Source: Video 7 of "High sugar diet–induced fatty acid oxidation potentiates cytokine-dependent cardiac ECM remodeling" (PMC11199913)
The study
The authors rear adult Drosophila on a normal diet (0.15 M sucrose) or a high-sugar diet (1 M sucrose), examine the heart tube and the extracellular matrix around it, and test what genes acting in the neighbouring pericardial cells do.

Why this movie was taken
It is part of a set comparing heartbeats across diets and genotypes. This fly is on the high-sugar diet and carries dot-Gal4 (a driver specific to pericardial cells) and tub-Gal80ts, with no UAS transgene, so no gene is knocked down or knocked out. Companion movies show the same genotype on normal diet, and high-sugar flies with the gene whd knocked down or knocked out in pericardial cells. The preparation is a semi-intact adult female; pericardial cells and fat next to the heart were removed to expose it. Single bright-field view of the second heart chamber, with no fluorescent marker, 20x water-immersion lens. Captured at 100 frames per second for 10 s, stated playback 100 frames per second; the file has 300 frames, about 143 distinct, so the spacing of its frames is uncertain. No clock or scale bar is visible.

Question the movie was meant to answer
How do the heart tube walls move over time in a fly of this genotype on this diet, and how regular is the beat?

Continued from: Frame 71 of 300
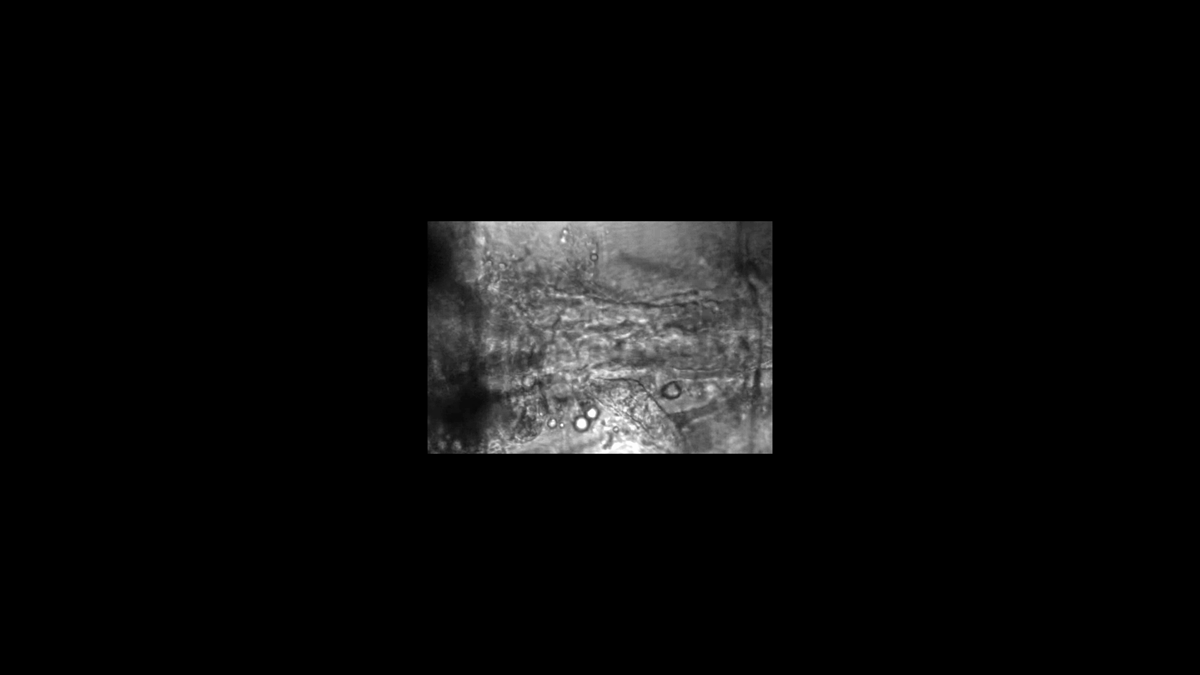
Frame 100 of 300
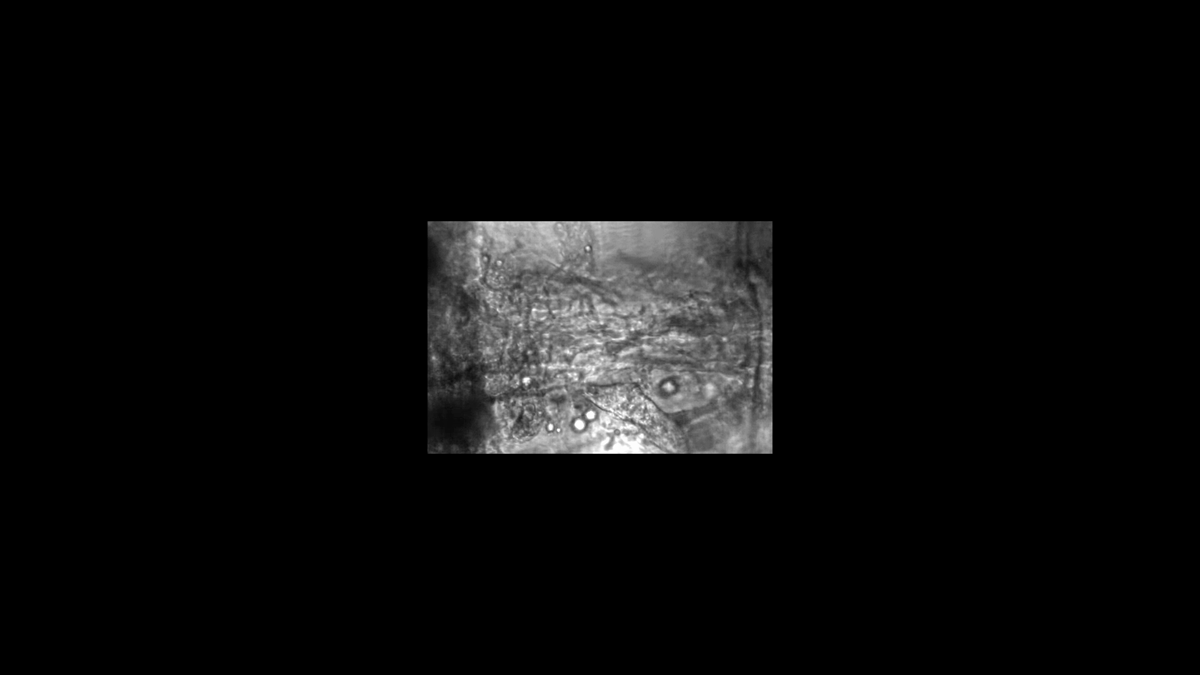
The cardiomyocytes finish the fourth contraction, rest, and then make a fifth that lasts about twice as long. The fourth reaches its full pull two frames into this interval, with both walls continuous and the wedge drawn toward the tube, and is back at rest three frames later, so it is a brief single contraction. The rest after it is the narrower position, with lengthwise streaks and crosswise bands.

The fifth contraction builds in the usual way: the upper border moves inward and sharpens, the opposite wall becomes a continuous wavy line, and the wedge is pulled in. For two or three frames the walls then give, the droplets beside the wedge slipping about halfway back, before the full pull reappears and finally gives way to rest. The tissue moves continuously through the dip, so this is probably one prolonged contraction, or two fused before the first had relaxed. It resembles the give and recovery in the first contraction.

The cardiomyocytes may be re-excited while still partly contracted, through residual calcium or delayed repolarisation. In other work, fly hearts lacking a repolarising potassium channel show early afterdepolarisations and arrhythmia [PMC5459509]. Nothing here reports voltage or calcium. Despite the unequal contractions, the heart returns almost to its earlier rest.

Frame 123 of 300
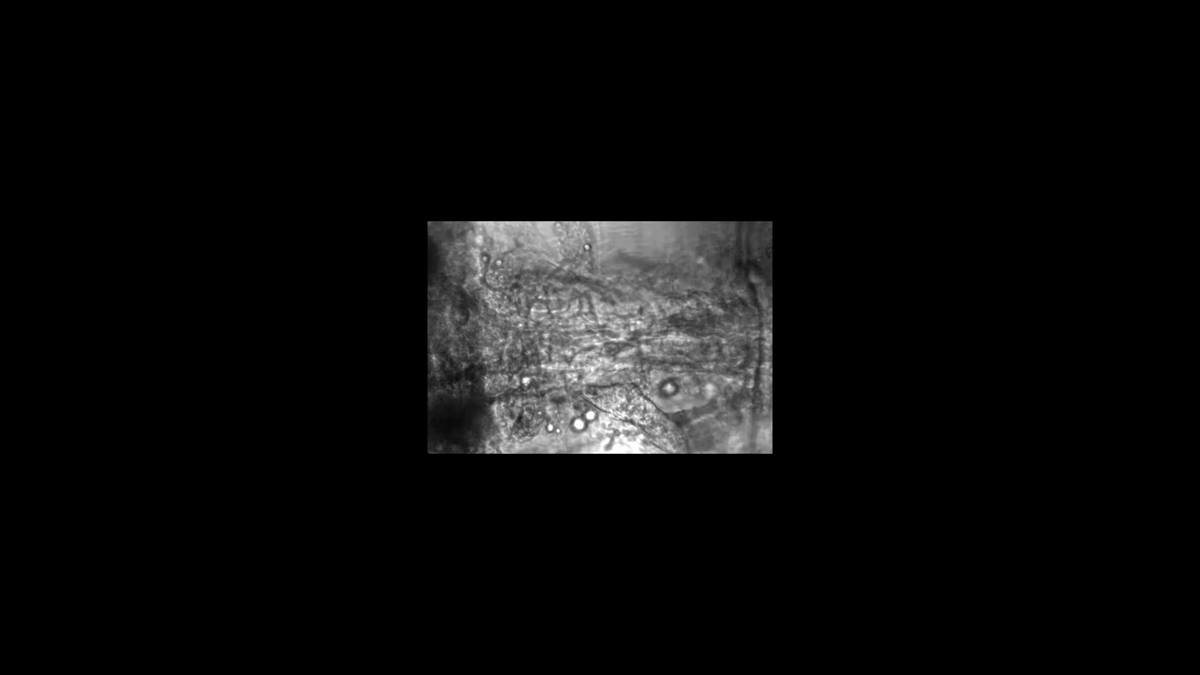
The cardiomyocytes contract and relax once more, and the heart returns to almost the same resting state, so this high-sugar heart still relaxes reproducibly. During rest the tissue settles slightly further: crosswise bands, probably circumferential myofibrils, become clearer, and the wedge tip and a droplet on the opposite flank creep away from the better-resolved end. This suggests slow matrix and alary-muscle recoil after the fast phase of relaxation.

In systole both walls sharpen into continuous lines, the upper one moving inward, while the flanking droplet and wedge are pulled toward the tube. A partly shortened state, with blurred midline tissue and a fading upper border, then precedes full rest. The droplets beside the wedge advance once and fall back without reversing, so this state is a stage of relaxation and not a second pull. The whole contraction takes about seven frames, against about twelve for the dipped one before it. It also begins about 24 frames after the start of that prolonged beat, longer than the recent 16 to 18, while the rest between them is of ordinary length. The heart therefore varies mainly in how long it stays contracted.

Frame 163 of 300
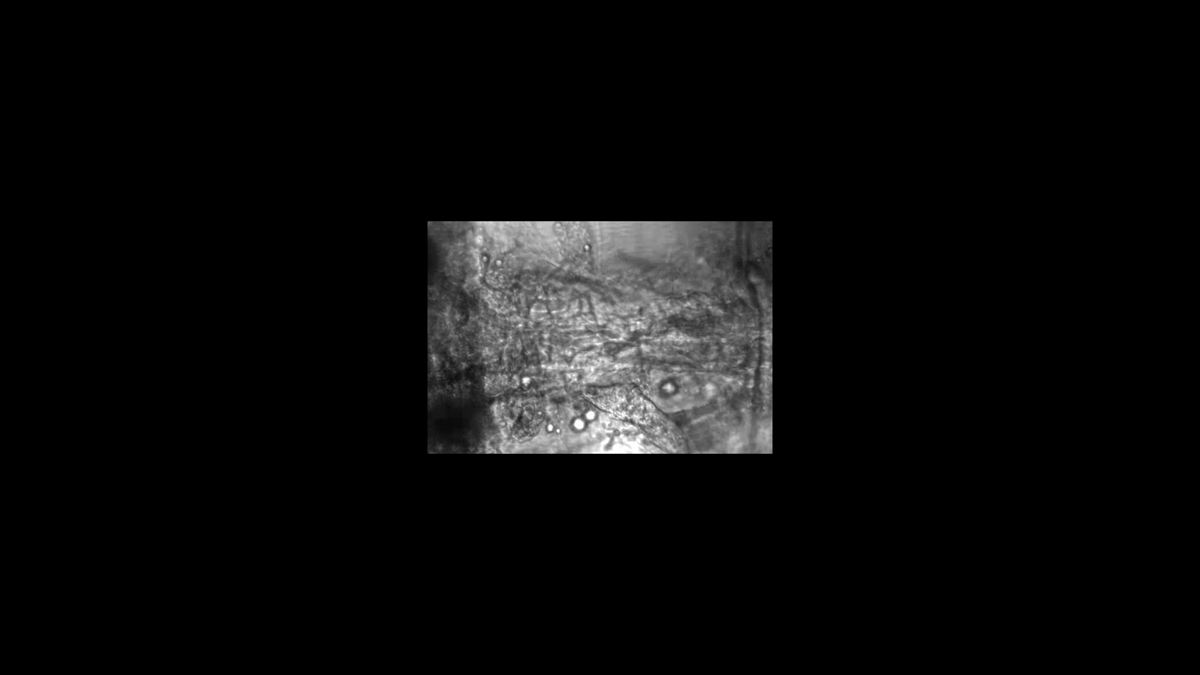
The cardiomyocytes make two more contractions, each a single pull and release, and return the heart almost exactly to its earlier, narrower rest both times. Systole begins abruptly from a quiet state: both walls become continuous lines, the upper one moves inward, and the wedge is drawn toward the tube. While the walls stay shortened, the wedge and nearby droplets slide a little farther toward the better-resolved end, probably because force still passes through attached matrix.

Relaxation is fast at first, through the same partly shortened state with blurred midline tissue and a fading upper border, then slows as crosswise bands sharpen and the tissue settles. Neither contraction has a dip or a second pull, and each lasts about seven or eight frames, like most so far. They start about 21 frames apart. With the one before, they make three ordinary beats in a row, so the two prolonged contractions seen so far look like intermittent events in an otherwise repeatable beat.

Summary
The fly heart beats myogenically: cardiomyocytes shorten circumferential myofibrils to narrow the tube, probably on calcium entry, then relax while matrix and attachments recoil. The notes follow the file to frame 163; it runs on to frame 300 with the same kind of beating.

The heart contracts 14 times, at about frames 7–20, 35–42, 52–59, 69–75, 86–97, 109–116, 126–134, 147–154, 169–174, 187–202, 214–225, 237–250, 263–270 and 280–293. In systole the upper border sharpens and moves inward, and flanking tissue is drawn toward the tube; in rest, lengthwise streaks and crosswise bands return. Eight contractions are brief single pulls. Six are prolonged, each with a partial release and a renewed pull. Most beats end in the same rest, but before the first contraction and after the second and ninth (frames 1–6, 43–51 and 175–186) the tube rests with its borders farther apart. Frame 1 and frame 163 are therefore both rest, but not the same rest.

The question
The walls alternate between rest and abrupt, lopsided inward movement, with the upper wall moving more than the opposite one (frames 65, 73 and 163). The beat is recurrent but not regular. Brief contractions last 6–8 frames and prolonged ones 12–14 or slightly more. Onsets are 16–21 frames apart after brief contractions and 23–28 after prolonged ones, whereas the rests stay near 9–16 frames. Irregularity thus comes mainly from the length of systole. The standard deviation of the onset intervals divided by their median is about 0.2 over 13 intervals. A study of three-week-old flies reported 0.16 on low sugar and 0.44 on high sugar by this measure [PMC3542070], but one 10-second clip is too short to place this fly.

Near-still frames occur at rest and not within contractions, so they are diastole and not file repeats. If the 300 frames span the stated 10 s evenly, the heart beats at about 1.4 per second, with brief contractions near 0.20–0.27 s and prolonged ones near 0.4–0.5 s. The brief values fit published semi-intact hearts, at 1–3 Hz and 0.2–0.28 s [PMC5459509]. In single companion flies, the same genotype on normal diet mostly beats every 14–16 frames with shorter contractions and a few early beats. A high-sugar fly with whd knocked down beats every 18–24 frames with contractions of about 5–9 frames. One fly per group cannot show an effect of diet or gene.

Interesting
1. Six of 14 contractions are prolonged with a dip and renewed pull (frames 7–20, 86–97, 187–202, 214–225, 237–250 and 280–293), including three in a row. Cardiomyocytes may be re-excited before relaxing, through delayed repolarisation or residual calcium, so that two beats fuse. Confidence is high for the prolongation, low for mechanism. Membrane voltage and GCaMP recorded at the original rate, across many flies on both diets, would test it.

2. The heart has two resting positions, with the borders parted by roughly 7% more in the wider one. The wider rest is followed by both brief and prolonged contractions, so it does not predict the next beat. Fuller relaxation, alary or ventral muscle tone, or a shift in depth could explain it. Confidence is moderate for the difference, low for cause. Labelled walls in volumetric imaging, before and after alary-muscle cutting, would separate these.

3. Relaxation is fast, then ends in slow settling (frames 20–34, 116–123 and 154–163), while contraction pulls neighbouring tissue along the heart as well as inward. Viscoelastic matrix and tethers could cause both and divert force from narrowing the lumen, although slow calcium removal, dissection and rolling could contribute. Confidence is moderate for the movement, low for its cause. Calcium imaging with wall tracking, before and after acute collagenase and in less-dissected hearts, would test it.

